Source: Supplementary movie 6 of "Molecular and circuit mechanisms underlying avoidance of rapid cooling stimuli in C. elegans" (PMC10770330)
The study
The authors apply controlled temperature drops to C. elegans, record behaviour and calcium in single identified neurons, and test which neurons, synapses and receptors take part in the response.

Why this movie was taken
RIA is an interneuron whose axon is known from earlier work to have compartmentalized calcium activity, so the authors recorded two parts of the cell together. A day 1 adult with a wild-type background, expressing the calcium sensor GCaMP6f in RIA (brighter when calcium rises), is glued to an agar pad in buffer over a Peltier cooler. The display is pseudo-coloured, apparently from dark green (dim) through purple and orange to white (bright); no colour key is given. Dashed red outlines mark the cell body and the nerve ring (axon) region. The inset plots temperature against time: 20.5 °C at first, cooling at 2.7 °C/s from about 5 s, then held near 15 °C. The yellow text gives the current cooling rate. Images were taken about every 0.33 s; the printed clock runs from 0 to about 49.8 s. No scale bar.

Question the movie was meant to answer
Does calcium in the RIA cell body and axon change with rapid cooling, and how do the two regions compare?

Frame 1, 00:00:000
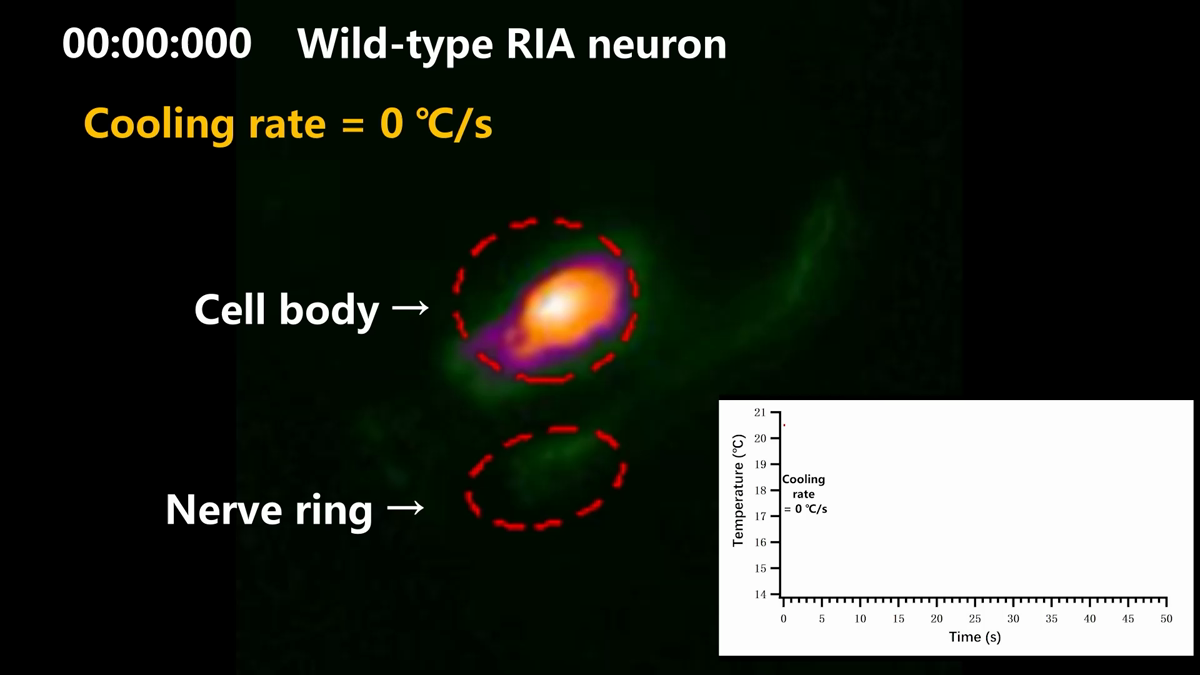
RIA is a head interneuron of *C. elegans*, one of a left-right pair, and its cell body sends a single neurite into the nerve ring, where it both receives and makes synapses. Earlier work places RIA downstream of thermosensory pathways, through interneurons such as AIY and AIZ, and links it to the head motor neurons. Acetylcholine from SMD motor neurons, acting through the muscarinic receptor GAR-3, can raise calcium in one axon segment independently of another, whereas sensory input tends to drive the segments together. The soma therefore need not report what the axon is doing, so this experiment asks whether rapid cooling changes calcium in both.

RIA is now at its pre-stimulus baseline, at about 20.5 °C with no cooling. GCaMP6f is strong in the soma, which tapers at one end, but barely above background in the outlined nerve ring region; a faint curved process beyond the soma is probably also neurite. This contrast does not show that resting calcium is higher in the soma, because a thick cell body holds far more sensor than a thin axon. Each region must be judged against its own baseline, and one frame cannot show whether that baseline is steady.

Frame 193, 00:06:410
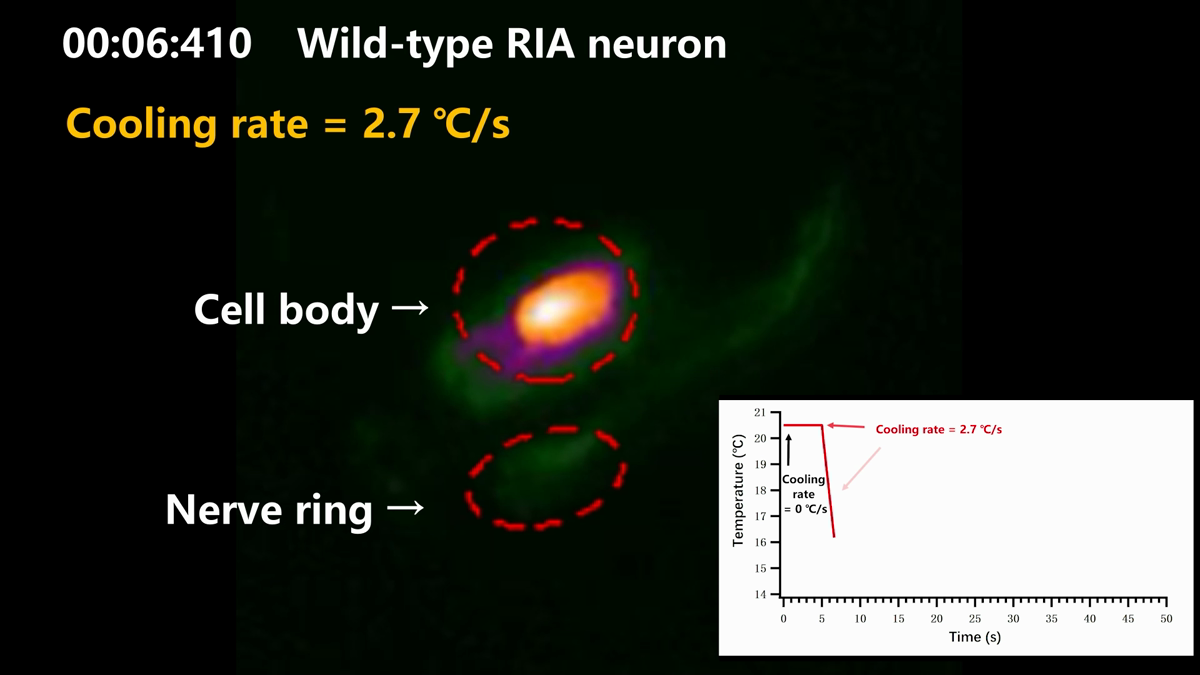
RIA's cell body has not responded yet, although the temperature has fallen to about 16 °C after roughly 1.4 s of cooling. The soma's GCaMP6f signal shrinks slightly and its tapered end dims, but this begins during the constant-temperature period, so cooling cannot have started it. The dim halo beyond that end spreads and wavers at the same time, so a small shift of the glued head or of focus is likelier than a fall in calcium, though bleaching or a slow calcium decline could contribute.

The nerve ring behaves differently. Its faint signal wavers without trend before the ramp, then starts a small, steady climb within about half a second of cooling and is now about a quarter higher above background, if the colour scale is linear. This could be the first axonal calcium entering, or the axon creeping into focus as the cold pad contracts.

Cooling therefore produces no immediate large calcium rise in either compartment. As an interneuron, RIA probably has to wait for sensory neurons and their partners to pass the signal on, and heat transfer to the worm and sensor kinetics could add delay.

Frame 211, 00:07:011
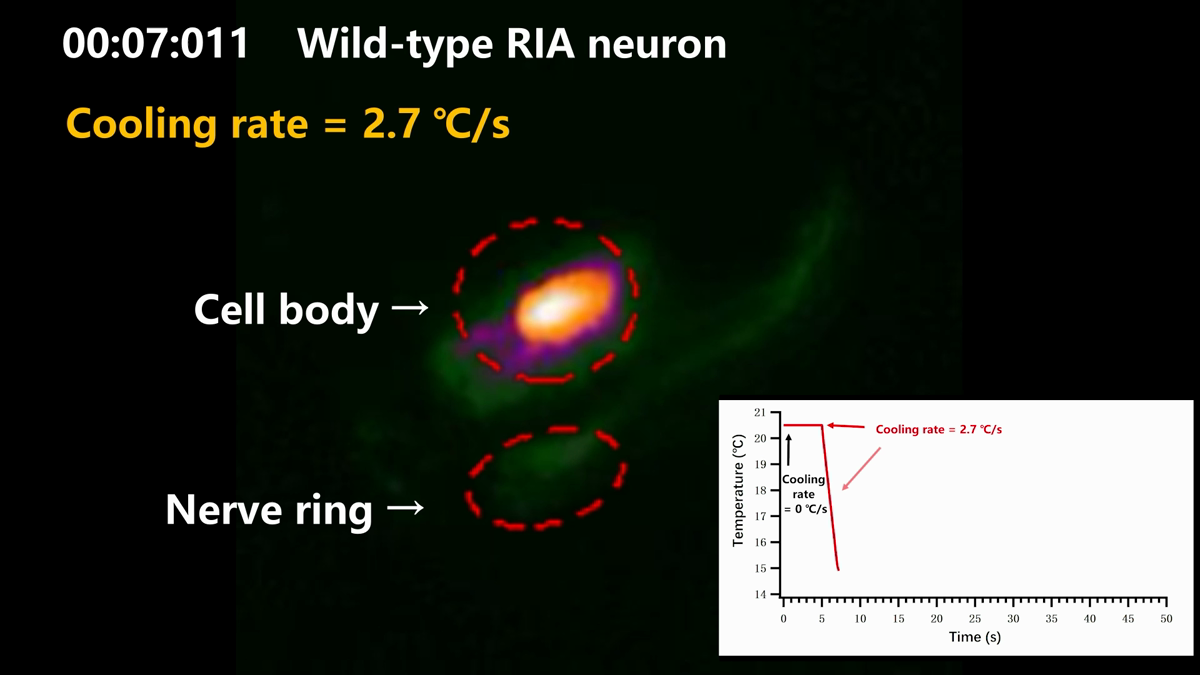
RIA still shows no strong calcium response as the temperature reaches about 15 °C, roughly 2 s after cooling began. The soma's GCaMP6f signal is unchanged and its tapered end stays dim. The nerve ring's faint signal rises a little further and is now roughly a third higher above background than before the ramp. That is more than its earlier wavering, so it may be the foot of an axonal rise, but it is still small enough for a change of focus to produce.

A drop of about 5.5 °C has therefore not driven a large, cell-wide calcium rise. Cooling also acts on the sensor itself: GCaMP6f binds calcium less tightly at 20 °C than at 37 °C (PMC5138832), an effect that would dim the signal rather than brighten it, and it should not spare the soma. If the axon grows while the soma stays flat, local synaptic input to the axon would be the likelier cause. Cooling is nearly over, so a later rise could be either a delayed reaction to the drop or a response to the new temperature.

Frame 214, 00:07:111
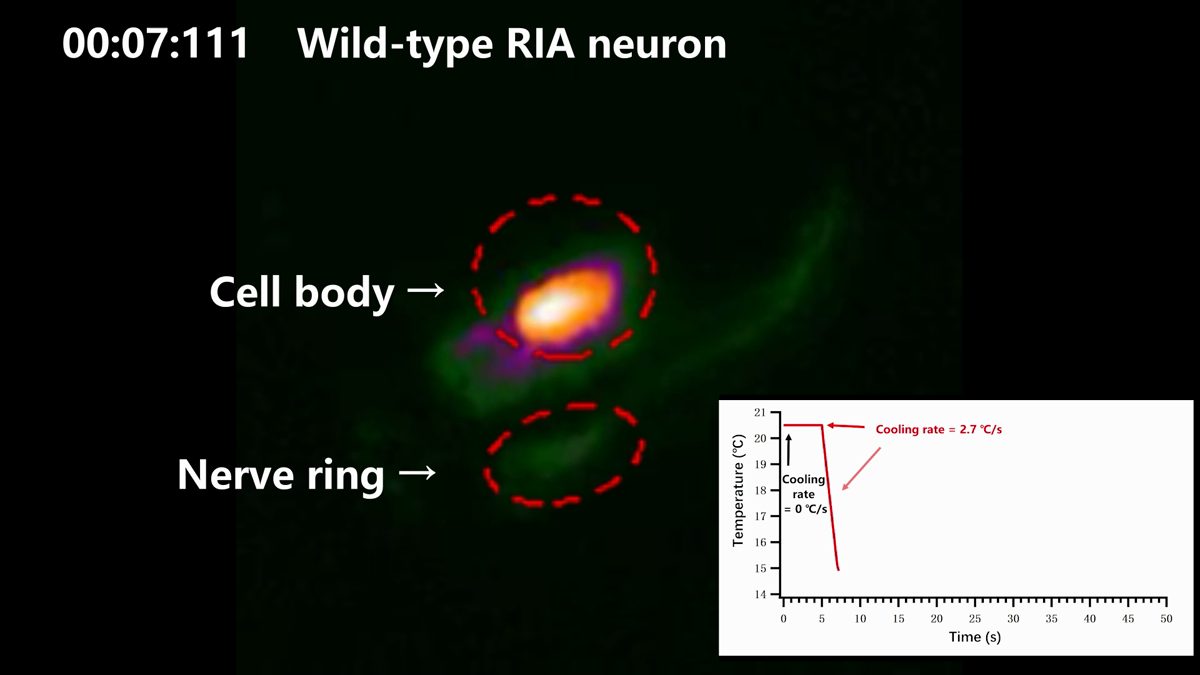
RIA shows no detectable calcium change in either compartment over this 0.1 s, while the worm is still cooling slightly, from about 15.0 toward 14.6 °C. GCaMP6f in the soma keeps its brightness and shape, and the axon's faint signal stays at the same level. This interval is shorter than the roughly 0.33 s between images, so it cannot reveal a new onset or rule out a response that is just starting.

The dashed outlines have been repositioned, while the soma and axon have stayed in place, so the axon's new position within the nerve ring outline is not evidence for activity in a particular axon subregion.

The fast part of the drop is over, although the temperature has not levelled off. A later rise would probably be a delayed effect of the drop passing through the circuit, or a response to the lower temperature itself; spontaneous or motor-related activity is also possible.

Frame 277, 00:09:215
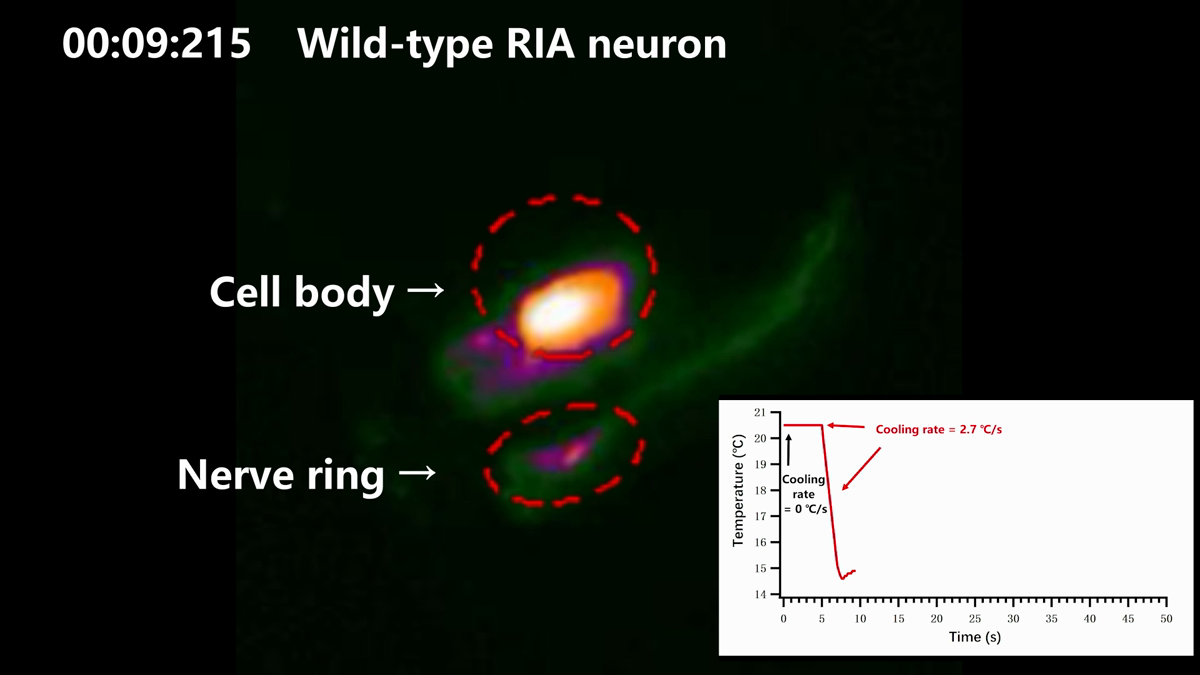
RIA is now responding, and its nerve ring axon leads. The axon's GCaMP6f signal begins to climb at about 7.4 s, some 2.4 s after cooling began, and rises steeply from about 8.4 s into a compact streak with a brighter spot by 9.2 s. The soma stays flat until about 7.9 s and then rises too: its bright core grows by more than a quarter, and its tapered end and the curved process brighten. The axon therefore starts about half a second earlier and has the much larger change relative to its own baseline, but the soma's rise is clear.

The cell also jumps by about a sixth of the soma's length near 7.7 s and swings back, so movement and refocusing may contribute, yet both compartments keep climbing as it moves back. Calcium entry fits this better. Synaptic drive to the axon is a likely source, with depolarization reaching the soma; this movie cannot identify the inputs.

The rise spans the last of the cooling, which bottoms out at about 14.6 °C near 7.6 s, and a slight rebound. It probably follows the drop with a delay, but a contribution from the rebound or from spontaneous activity remains possible.

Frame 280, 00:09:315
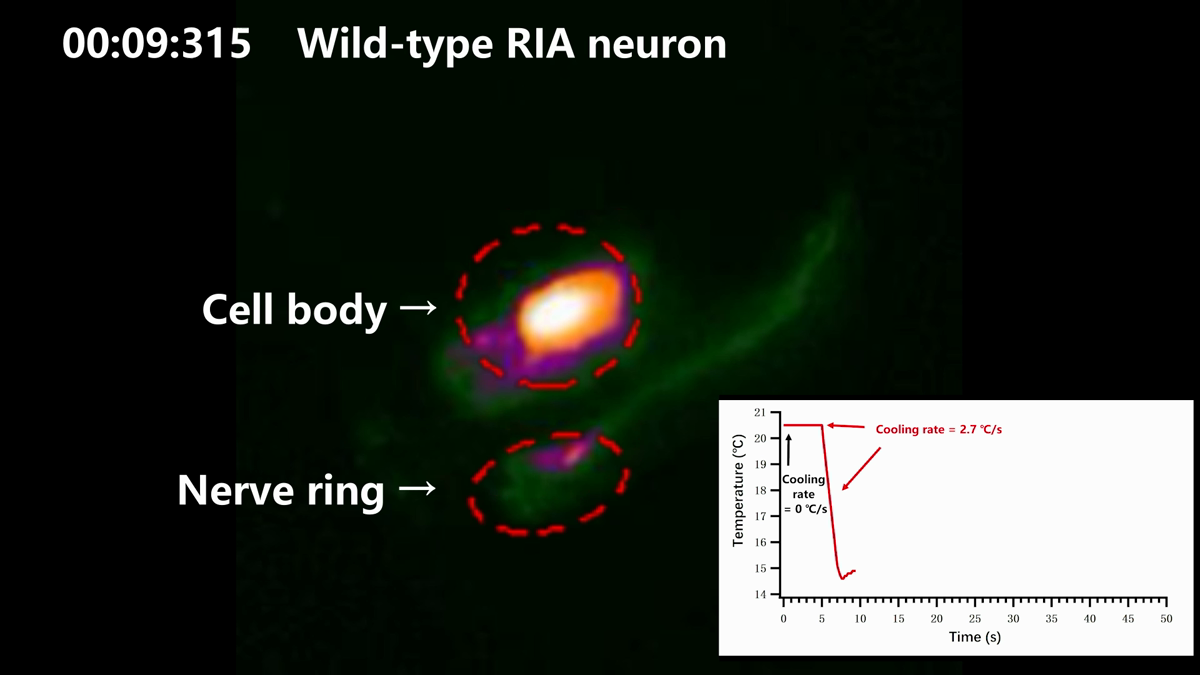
RIA's calcium response holds in both compartments over this 0.1 s, with no detectable further rise or fall. In the nerve ring, the axon keeps its compact GCaMP6f streak and brighter spot at about the level reached at 9.2 s, and the soma's core, tapered end and the curved process look the same. Because this step is shorter than the roughly 0.33 s between images, it cannot tell us whether the response is still climbing or has reached a plateau.

The dashed outlines have been moved again while the cell stayed in place. The active axon stretch now lies at the soma-facing edge of its outline, but calcium has not spread or shifted along the axon. The persistence of the signal is compatible with sustained calcium elevation, although GCaMP6f's own slow decay would also carry it across so brief an interval.

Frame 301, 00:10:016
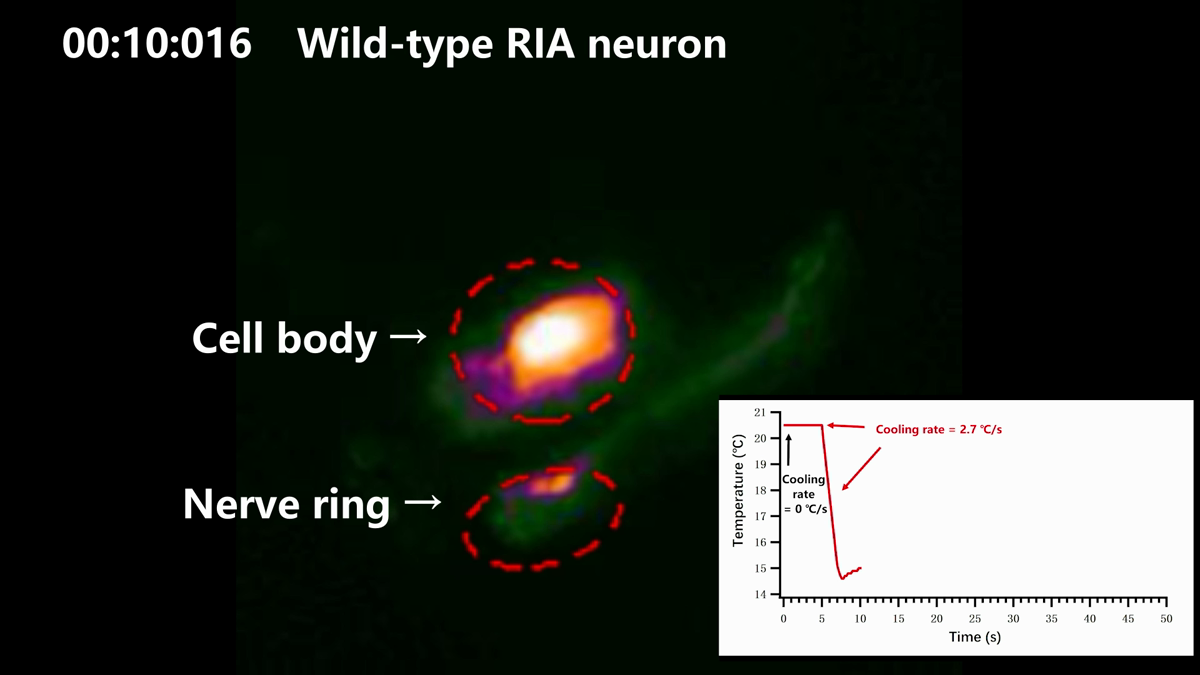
RIA's calcium response is still building in both compartments. The axon's GCaMP6f hotspot brightens with each new image, from 9.4 to 9.7 to 10.0 s, though by less each time, and its brightest stretch lengthens. The dimmer signal around it in the nerve ring also rises, so the response is centred on one stretch but not confined to it. The soma's bright zone grows by another seventh or so over the same images, and a short stretch of the curved process brightens from about 9.7 s. The axon still shows the larger change relative to its own baseline.

This pattern fits continuing synaptic drive to the axon with depolarization reaching the soma, probably through voltage-gated calcium channels, though GCaMP6f's kinetics smooth the true time course. The climb continues while temperature creeps back to about 15 °C, so RIA is not simply tracking the cooling rate.

Soma and axon shift together by about a quarter of the soma's length in these 0.7 s, so the head is probably moving. Earlier work shows that head bends raise calcium in RIA's nerve ring segments through input from SMD motor neurons (PMC6325537). Motor feedback could therefore add to the axonal rise, and refocusing could exaggerate the hotspot.

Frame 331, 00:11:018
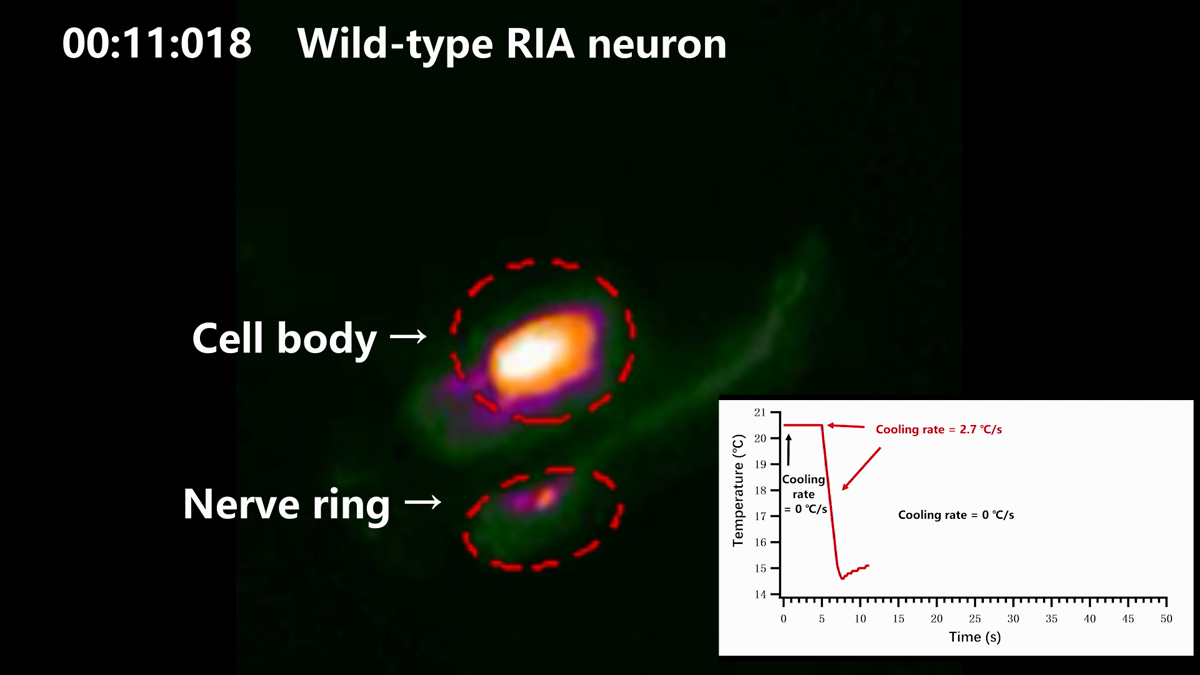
RIA's calcium response is now receding in both compartments, after peaking together at about 10.0 to 10.4 s, some 5 s after cooling began. By 11.0 s the axon's GCaMP6f streak has shortened and dimmed, but only by about a seventh of its rise, leaving a hotspot far above its pre-response level. The soma has lost somewhat more of its own smaller rise, about a quarter, and the curved process dims slightly.

Calcium is probably being cleared by pumps and exchangers as synaptic drive weakens. The shared peak suggests that one event drives the whole cell, as in the whole-axon calcium signals that sensory input evokes in RIA in other work (PMC6325537), although no soma was followed there. Temperature stays near 15 °C, so the decline suggests a transient or adapting response rather than a signal of absolute cold.

Soma and axon continue to shift together, by another quarter of the soma's length, so head movement or defocus could account for some of the dimming, and another rise remains possible.

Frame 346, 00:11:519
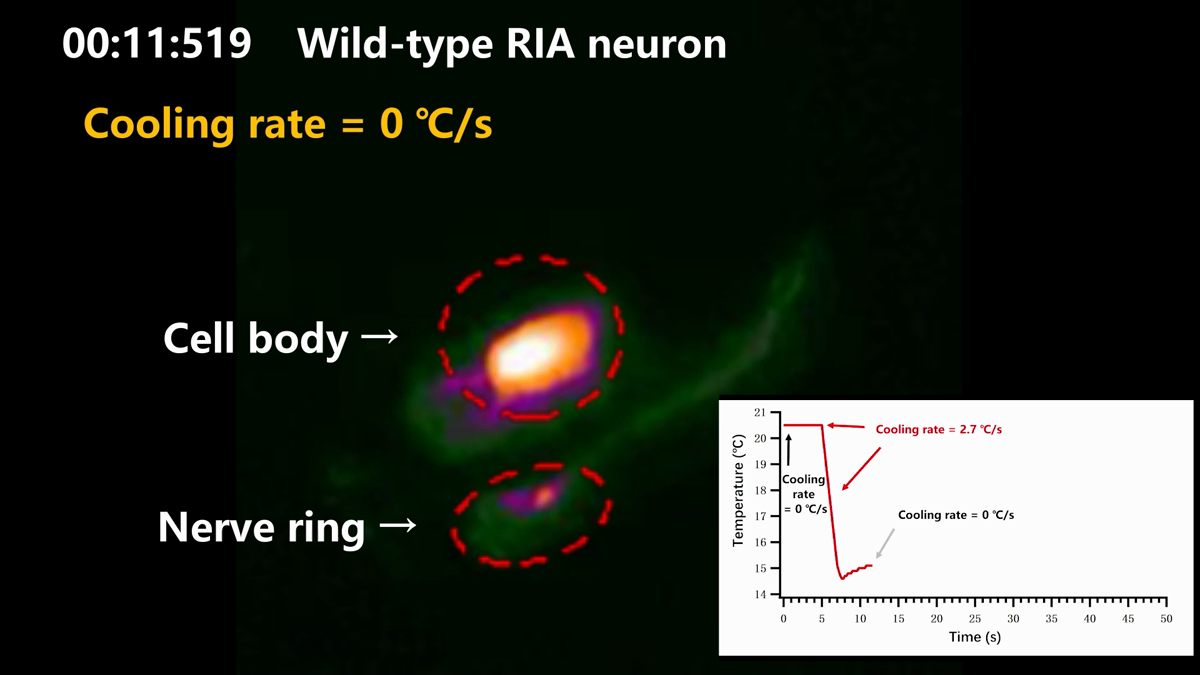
RIA's calcium keeps falling slowly in both compartments over this half second. The single new image here, at about 11.4 s, shows the axon's hotspot in the nerve ring slightly dimmer than at 11.0 s, with about four fifths of its rise remaining. The soma's bright zone is also a little smaller, and the soma has now lost around two fifths of its own rise. The tapered end and the curved process look about the same.

The remaining axonal signal may reflect continuing synaptic drive balancing part of the calcium extrusion. GCaMP6f releases calcium at roughly 1 to 5 per second at 20 °C (PMC5138832), so sensor unbinding can slow the decline somewhat but would not by itself hold the signal up for long. The soma and axon hardly move here, so the hotspot's persistence is unlikely to come from a shift in position. The "0 °C/s" label appears now, but active cooling ended near 7.6 s and temperature stays close to 15 °C, so RIA is not receiving a new thermal stimulus.

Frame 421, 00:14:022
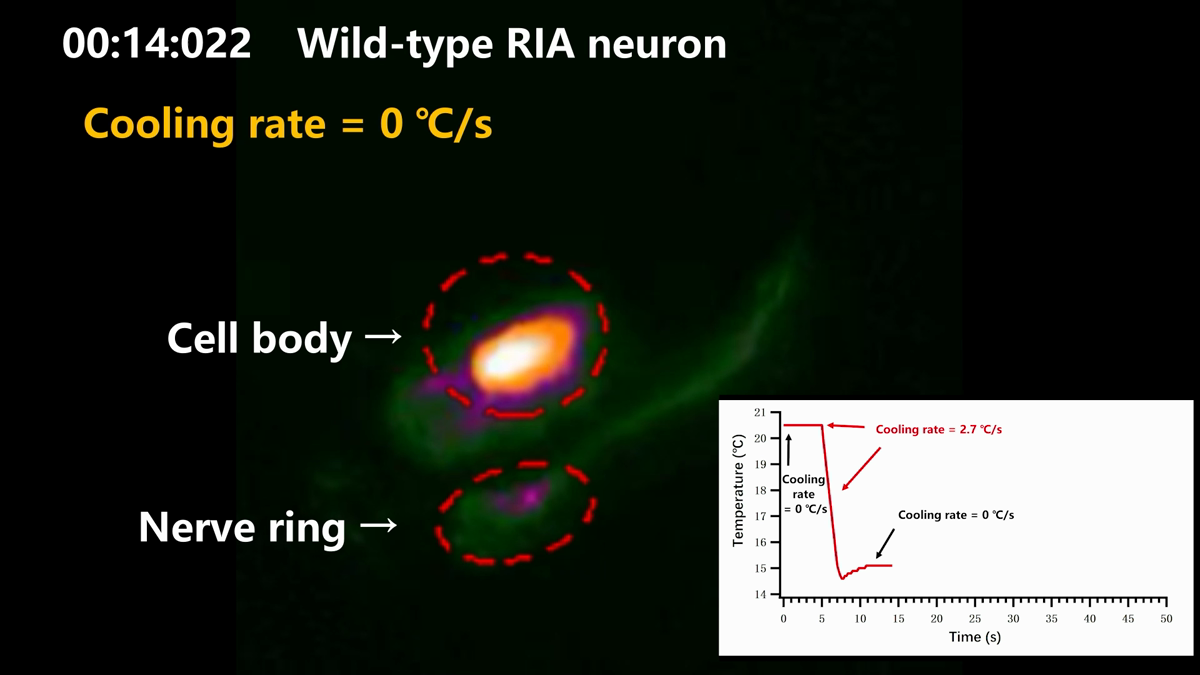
RIA continues to lose calcium, and the soma is ahead of the axon in returning toward rest. The axon's GCaMP6f hotspot in the nerve ring fades step by step until about 13.2 s and more slowly to 14.0 s. If the colour scale is linear, it has lost a little under half of its rise, so a distinct patch remains, well above its faint pre-response level. The soma has lost about two thirds of its smaller rise, and its bright zone is only slightly larger than before the response.

Temperature is now flat at about 15.1 °C, so RIA's activity is falling while the worm stays cold. This strengthens the case for a transient response to the drop over a sustained signal of absolute temperature. Fading sensory drive, synaptic adaptation and calcium extrusion could all contribute. The axon's slower return suggests that local synaptic input or slow local clearance holds its calcium up after the soma has largely recovered.

The cell still drifts, so a change of focus could favour one compartment. Without an uncooled control, spontaneous activity also remains possible.

